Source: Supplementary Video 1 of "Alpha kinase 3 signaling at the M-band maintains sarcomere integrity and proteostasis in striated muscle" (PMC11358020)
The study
Variants in ALPK3, an atypical kinase, are linked to hypertrophic cardiomyopathy. The authors use tagged and mutant human pluripotent stem cell lines, a mouse model and mass spectrometry to ask where ALPK3 is in muscle cells and what it does. Earlier studies, which relied on transient overexpression, reported it in the nucleus, or in the nucleus and sarcomere.

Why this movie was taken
It is part of the description of the reporter line. The cells are live, beating cardiomyocytes differentiated from human embryonic stem cells (HES3 NKX2-5 eGFP/+ background), with no disease mutation introduced. The red fluorescent protein tdTomato is fused to the C terminus of endogenous ALPK3. There is a single panel shown in green; this is presumably a display colour for tdTomato, but the caption does not say so, and the parent line also carries an eGFP reporter. No other marker is stated. Frame interval, scale, culture age and microscope settings for this movie are not given.

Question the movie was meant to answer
Where is tagged ALPK3 found in a living cardiomyocyte, and what happens to its pattern while the cell beats?

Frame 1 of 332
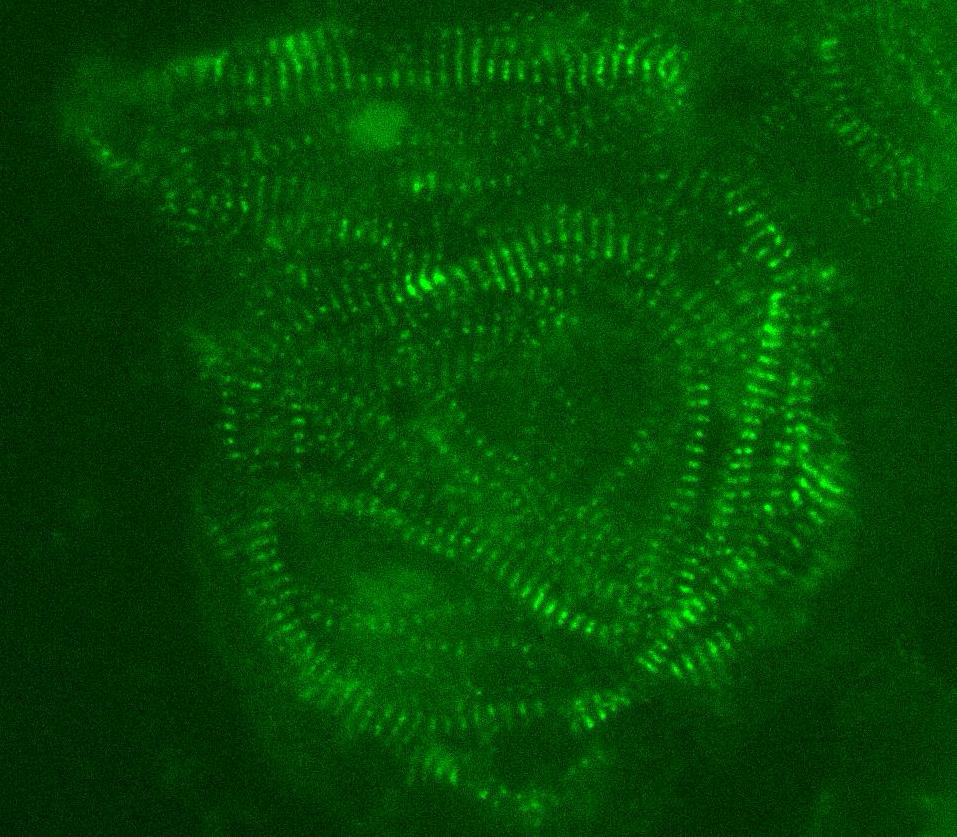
These are human stem-cell-derived cardiomyocytes, and their tagged ALPK3 is concentrated at a repeating site along the myofibrils. tdTomato, presumably the signal shown, is fused to the endogenous protein, so the pattern should follow native expression and avoid the overexpression that complicates earlier reports. Each myofibril is a chain of sarcomeres: actin filaments anchored at Z-discs interdigitate with myosin filaments cross-linked at the central M-band. With each beat, calcium release lets myosin pull the Z-discs toward the M-band, and titin's elasticity helps restore length.

ALPK3 forms narrow, regularly spaced bars across fibrils that curve along the cell margins and cross one another inside, the multidirectional layout typical of immature cardiomyocytes in culture. One bar per repeat fits either Z-disc or M-band; without a second marker, this frame cannot decide.

The nuclear question is also open. A smooth oval in the upper cell may be a nucleus, but it is only about three bar spacings across, whereas Hoechst-stained nuclei in another recording of the same reporter line span six or more. A fainter patch lies in the lower cell. Either could contain tagged ALPK3, parental eGFP if it is detected, or out-of-focus light. The bars are distinct now, but one frame cannot show whether the sarcomeres are relaxed or shortened. The coming beats will test whether ALPK3 stays on the moving sarcomeres or disperses.

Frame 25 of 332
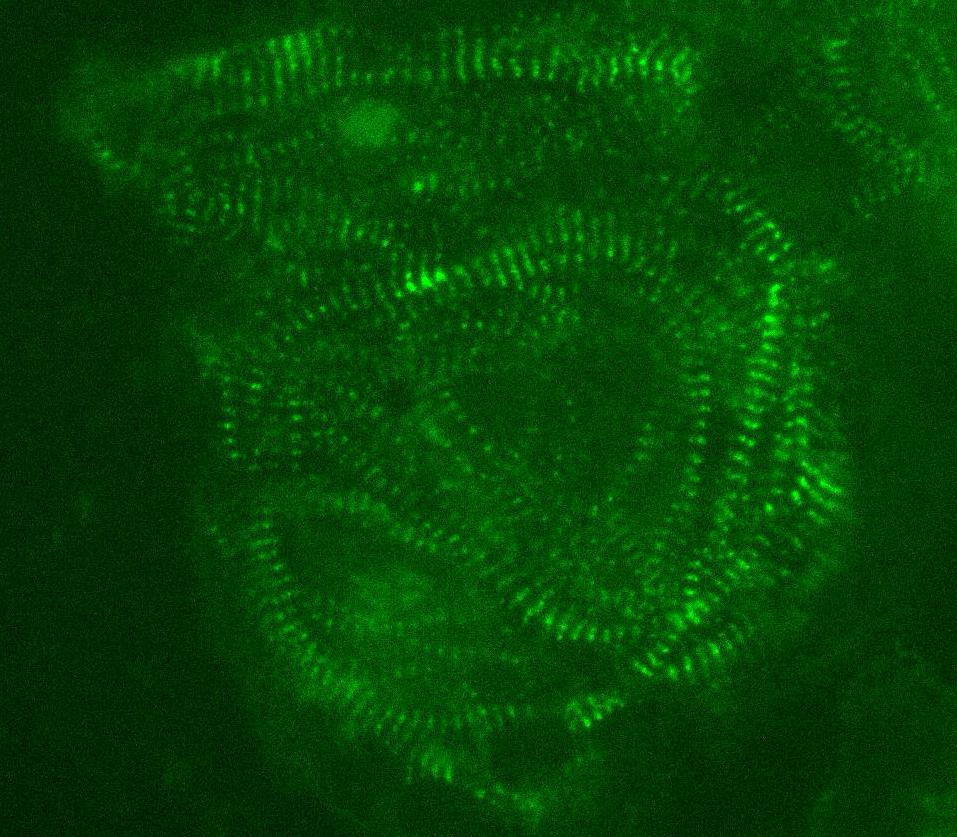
The cardiomyocytes are starting to relax, but not all sarcomeres let go together, and tagged ALPK3 moves with them. Little changes at first; then, over roughly the second half of the interval, the upper cell's long fibril lengthens by about 3%, its two ends moving apart. Sarcomeres in its middle stretch by up to a fifth, those just beside them toward the far end shorten further, and those facing the neighbouring cell stay tightly packed. The diagonal fibril between the central and lower cell regions bows outward as its bars spread, while the opposite margin's fibrils still draw tighter.

Such opposite changes cannot come from drift. They fit falling activation in which weaker sarcomeres yield first to the pull of still-active ones, the "give" described in isolated myofibrils (PMC7932984). The cells were therefore probably already shortened in frame 1. The neighbour's bars draw slightly closer, so it is probably still contracting.

ALPK3 remains in separate bars even where fibrils bend, with no visible spread into the cytoplasm, as expected if it is anchored to a sarcomeric structure. Some central bars fade, possibly by leaving focus. The presumed nucleus shifts slightly, probably dragged by surrounding fibrils, but its signal remains unidentified.

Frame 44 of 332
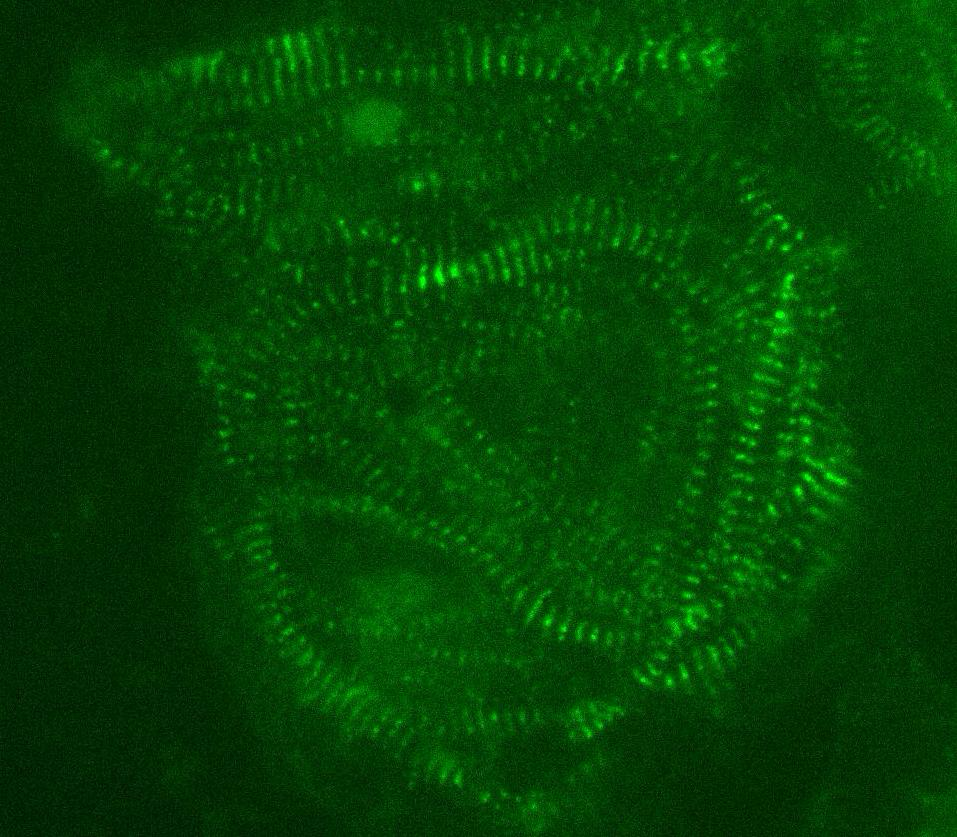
The cardiomyocytes keep relaxing: their myofibrils lengthen, carrying the tagged ALPK3 bars outward. The upper cell's long fibril gains about 7%. Its far end barely moves, while its end facing the neighbour advances by about 6% of the fibril's length, fastest early in the interval and then slowing. Sarcomeres at that end, still tightly packed at the start, now yield and spread by roughly 40%; the middle sarcomeres that stretched first peak and begin to shorten back, and those beside them finally lengthen. The fibrils along the opposite margin re-lengthen and move outward.

As calcium is removed and cross-bridges detach, titin recoil and stretched attachments would restore length, but an added pull is likely: the neighbouring cell's bars draw closer until late in the interval and its fibrils shift away from the upper cell. The neighbour is therefore probably still contracting and stretching the already relaxed sarcomeres that face it.

ALPK3 stays in single, separate bars with no visible cytoplasmic release even across this large strain, supporting stable sarcomeric anchoring. The presumed nuclear signal shows no clear change, so ALPK3 does not visibly shuttle there during this movement.

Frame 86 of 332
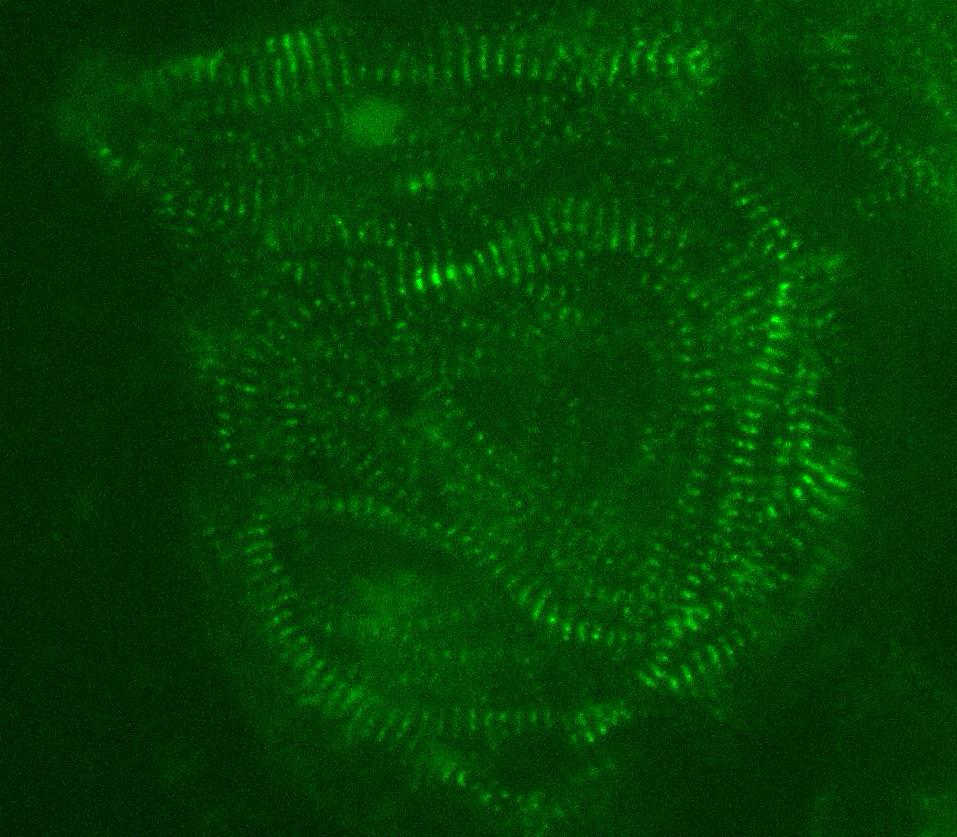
The upper cell gives back a small part of the length it had gained as its neighbour relaxes, and then all the fibrils sit almost still, probably resting between beats. The upper cell's long fibril shortens by about 3%, less than half of what it had just gained, nearly all of it in the sarcomeres facing the neighbour, whose bars close up by about a tenth. In the first part of the same interval the neighbour's bars spread by 15-20% and its fibrils move back toward the upper cell, while the lower fibrils move much less, so it is not drift of the whole field.

The matching place and time suggest that the neighbour, relaxing later, had been holding these sarcomeres stretched and now lets them return to resting length. Plain elastic settling could add to this, and without a force or calcium readout the two cannot be fully separated. Either way, some of the earlier lengthening was transient stretch.

ALPK3 stays in sharp, single bars with dim gaps, and the presumed nuclear signal does not rise. Its sarcomeric position therefore persists through this near-quiet period as well as during movement, though Z-disc and M-band remain undistinguished.

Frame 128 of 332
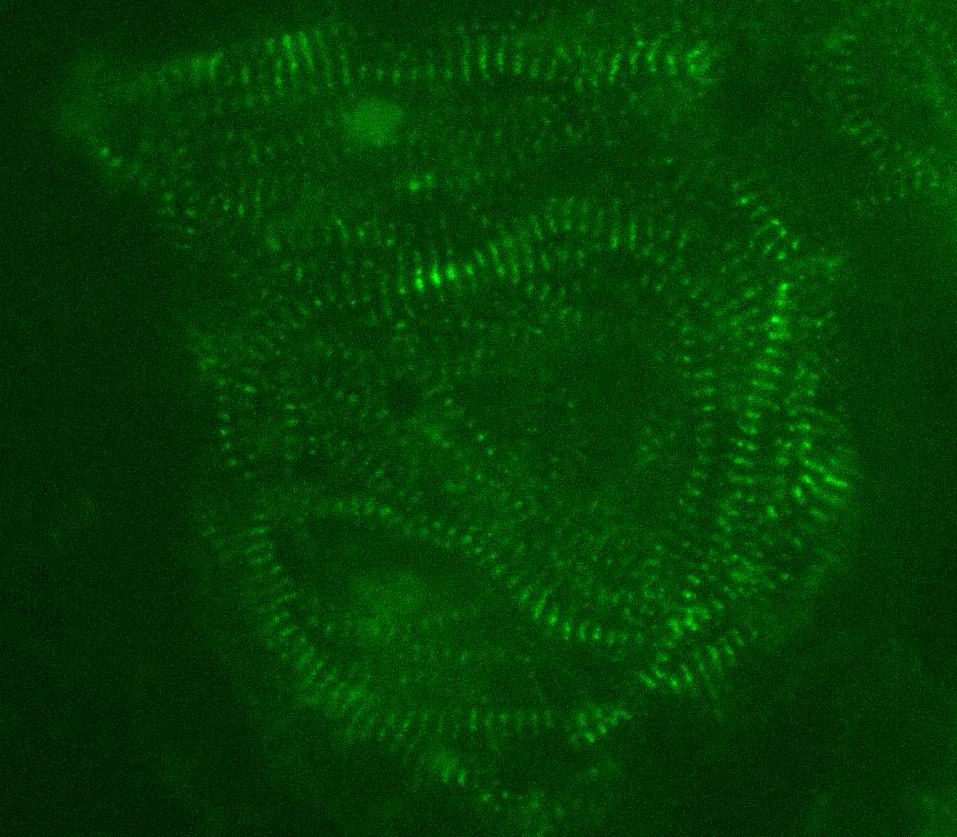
The cardiomyocytes are resting between beats: their myofibrils hold the same length and curvature throughout, with no movement above frame-to-frame flicker. The upper cell's long fibril keeps both ends in place, and the margin fibrils and the neighbouring cell's fibrils are equally still. Calcium is probably low and few cross-bridges are cycling, so titin, the cytoskeleton and the cells' attachments would set this length.

The fibrils do not re-lengthen after the small shortening noted earlier. That favours settling to resting length over a weak contraction, which should have been followed by relaxation, although a steady pull from the neighbour remains possible.

At rest, tagged ALPK3 remains in the same single bars with dim gaps, so its sarcomeric position does not depend on active contraction. The signal is slightly dimmer across the cells, more likely from bleaching than from ALPK3 leaving the sarcomeres, because the gaps and the presumed nucleus do not brighten.

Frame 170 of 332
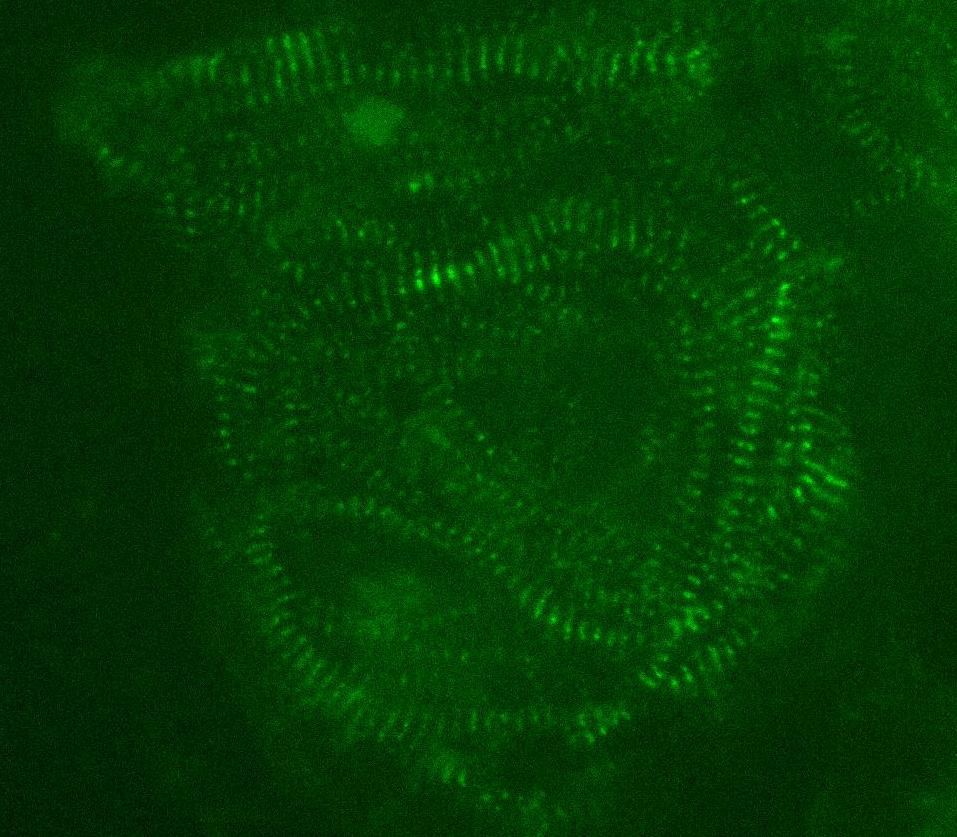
The cardiomyocytes are still resting: no fibril shortens, lengthens or bends beyond frame-to-frame flicker, and both ends of the upper cell's long fibril and the fibrils along the opposite margin stay in place. With the previous interval, this pause now lasts longer than the earlier relaxation and settling. Calcium has therefore probably stayed below the level needed for a beat, with the next one awaiting a pacemaker-like depolarization in these cells or a signal from a coupled neighbour.

Tagged ALPK3 keeps the same bars, and the brightest in the central fibril remain the brightest, so prolonged rest causes no visible redistribution. Individual molecules could still exchange at each site without changing this pattern; photobleaching recovery would be needed to test that. The presumed nuclear signal does not rise, giving no sign of ALPK3 moving there at rest, and some bars are only marginally dimmer, consistent with continued bleaching.

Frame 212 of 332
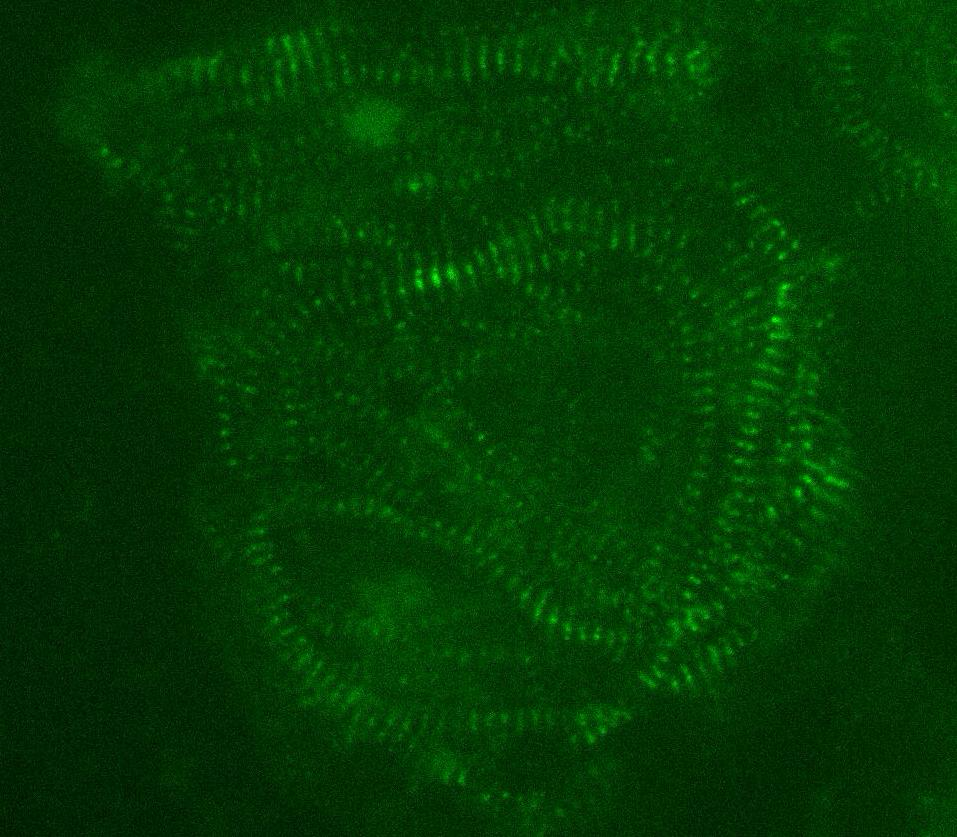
The cardiomyocytes are still at rest, with no sign of the next beat. The upper cell's long fibril keeps its length, the curved fibrils along the opposite margin keep their bend and bar spacing, and the neighbouring cell's fibrils are equally still. Because no fibril twitches locally, there is no visible sign of isolated calcium release strong enough to shorten even part of a cell. The neighbour's quiet also means that no visible beat there is failing to spread, though this does not establish that the cells are electrically coupled.

Tagged ALPK3 remains in the same narrow bars, including where fibrils cross or curve, so its sarcomeric position is stable through a third quiet interval. The bars are again slightly dimmer without any gain in the gaps or the presumed nucleus, which still favours bleaching over release. Only another contraction can now add to the test of whether ALPK3 stays anchored under load.

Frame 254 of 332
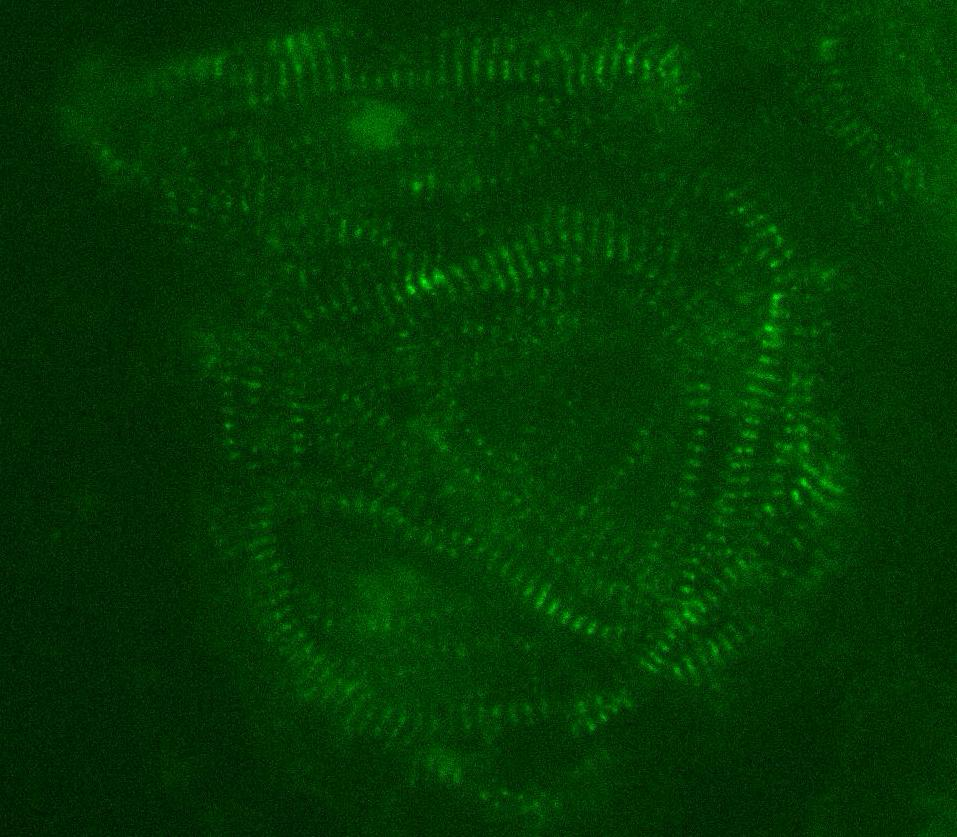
The cardiomyocytes contract again. Rest holds for about the first two-thirds of the interval, then the myofibrils shorten abruptly: the upper cell's long fibril reaches half its shortening within about four frames and is nearly complete, about 7% shorter, at the end. Its two ends move toward each other, the end facing the neighbour most, and the presumed nucleus moves slightly with the far end. The central cell region's opposite margins both move inward and the lower fibril lifts, a convergence that drift cannot explain and that fits calcium-triggered cross-bridge cycling. The diagonal fibril straightens, as if drawn taut, and a thin fibril inside the central region becomes clearer, probably by moving into focus.

Shortening is uneven: sarcomeres facing the neighbour shorten by about 15%, those near the far end hardly at all, probably through differences in attachment or strength. The neighbour's fibrils shift toward these cells while its own bars close by only a few percent, so it is probably mostly pulled at first.

Tagged ALPK3 travels with the sarcomeres in single, separate bars, without filling the gaps or visibly brightening the presumed nucleus. This renewed loading supports stable anchoring, but still fits either Z-disc or M-band.

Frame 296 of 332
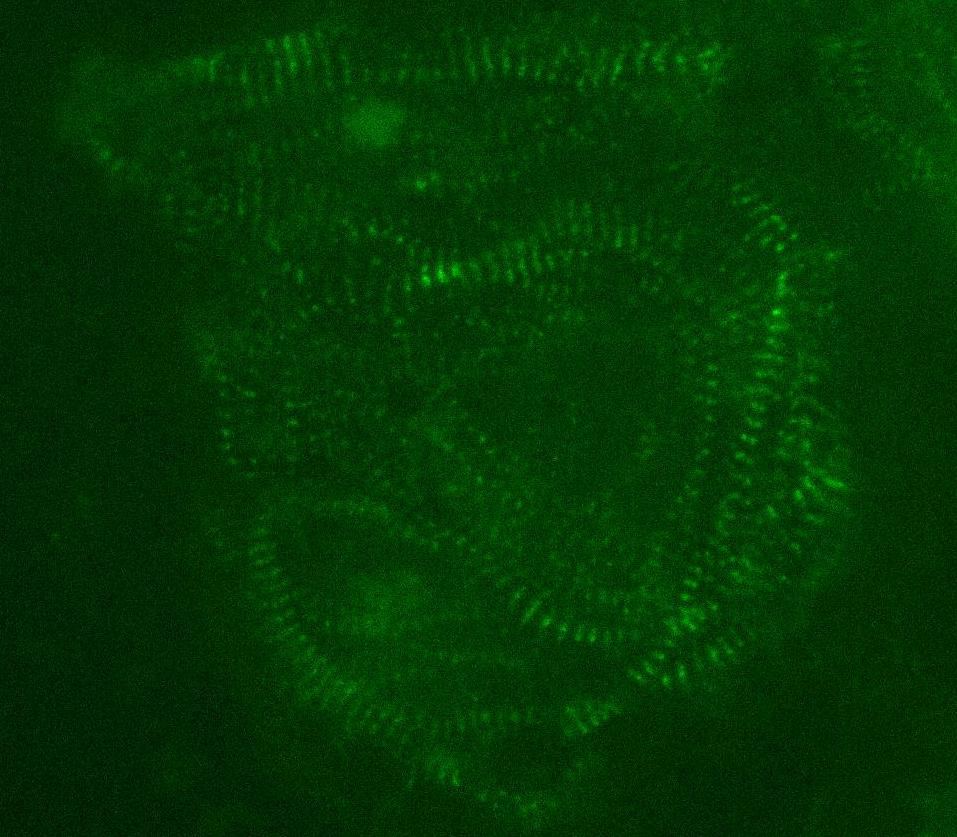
The cardiomyocytes hold their contraction, then relax sarcomere by sarcomere. The myofibrils stay short for a little over half the interval; the upper cell's long fibril then lengthens by about 10%, ending slightly longer than at rest, mostly by advance of the end facing the neighbour. A group of sarcomeres toward the far end of its middle yields first and briefly overstretches, before the next group along, a different starting place from the previous relaxation. In other stem-cell cardiomyocytes the yielding sarcomeres vary randomly from beat to beat (PMC13574337), which would fit.

The central region's margins spread apart, and the diagonal fibril bows again as its bars spread by about a quarter. The opposite margin's fibrils turn wavy while their bars are still closely spaced, probably because tension falls unevenly as calcium is removed and cross-bridges detach. The neighbour's bars keep closing up as its fibrils move away, so it is probably still contracting and pulling on the relaxed end.

Tagged ALPK3 moves outward in single bars, even where fibrils buckle. Some bars fade or break up, probably through tilt or focus, but neither the gaps nor the presumed nucleus visibly brighten. ALPK3 thus appears to stay on sarcomeres through shortening, holding and re-lengthening.

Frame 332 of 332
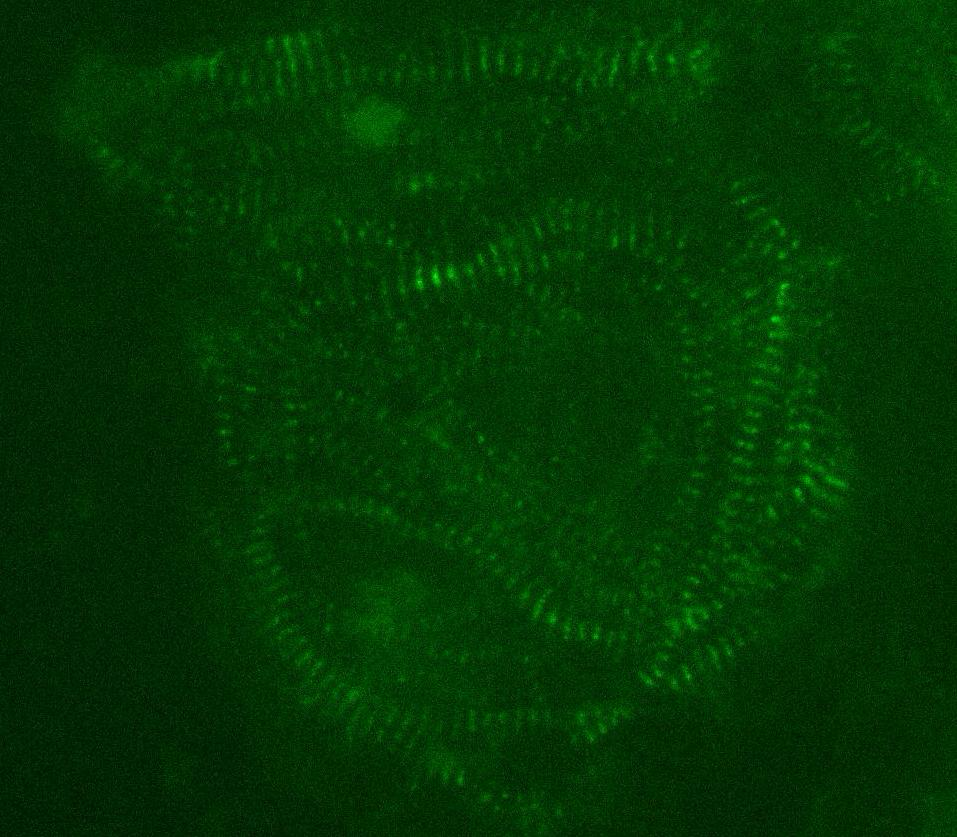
The cardiomyocytes finish relaxing and settle toward rest. Early in the interval, the wavy fibrils along the opposite margin straighten into orderly ladders, and the diagonal fibril smooths into an even curve as its stretched bars move back together. Uneven tension is probably dissipating as the remaining cross-bridges detach. The upper cell's long fibril lengthens by only about another 1%, then shortens by about 3%, mainly where its sarcomeres face the neighbour.

The earlier relaxation ended with the same overshoot and retraction. Both times the retraction comes as the neighbour's bars spread again, here after staying tightly packed in the first frames of this interval. That favours release of a late-relaxing neighbour's pull over a chance weak contraction, although elastic recoil probably contributes.

Tagged ALPK3 remains in single bars that regain their order as the fibrils straighten, so the earlier broken pattern probably reflected buckling and focus rather than release. The movie thus supports stable sarcomeric anchoring through a full beat, with no visible shuttling to the presumed nucleus. A steady nuclear pool cannot be excluded, and separating Z-disc from M-band would need a marker such as α-actinin or myomesin.

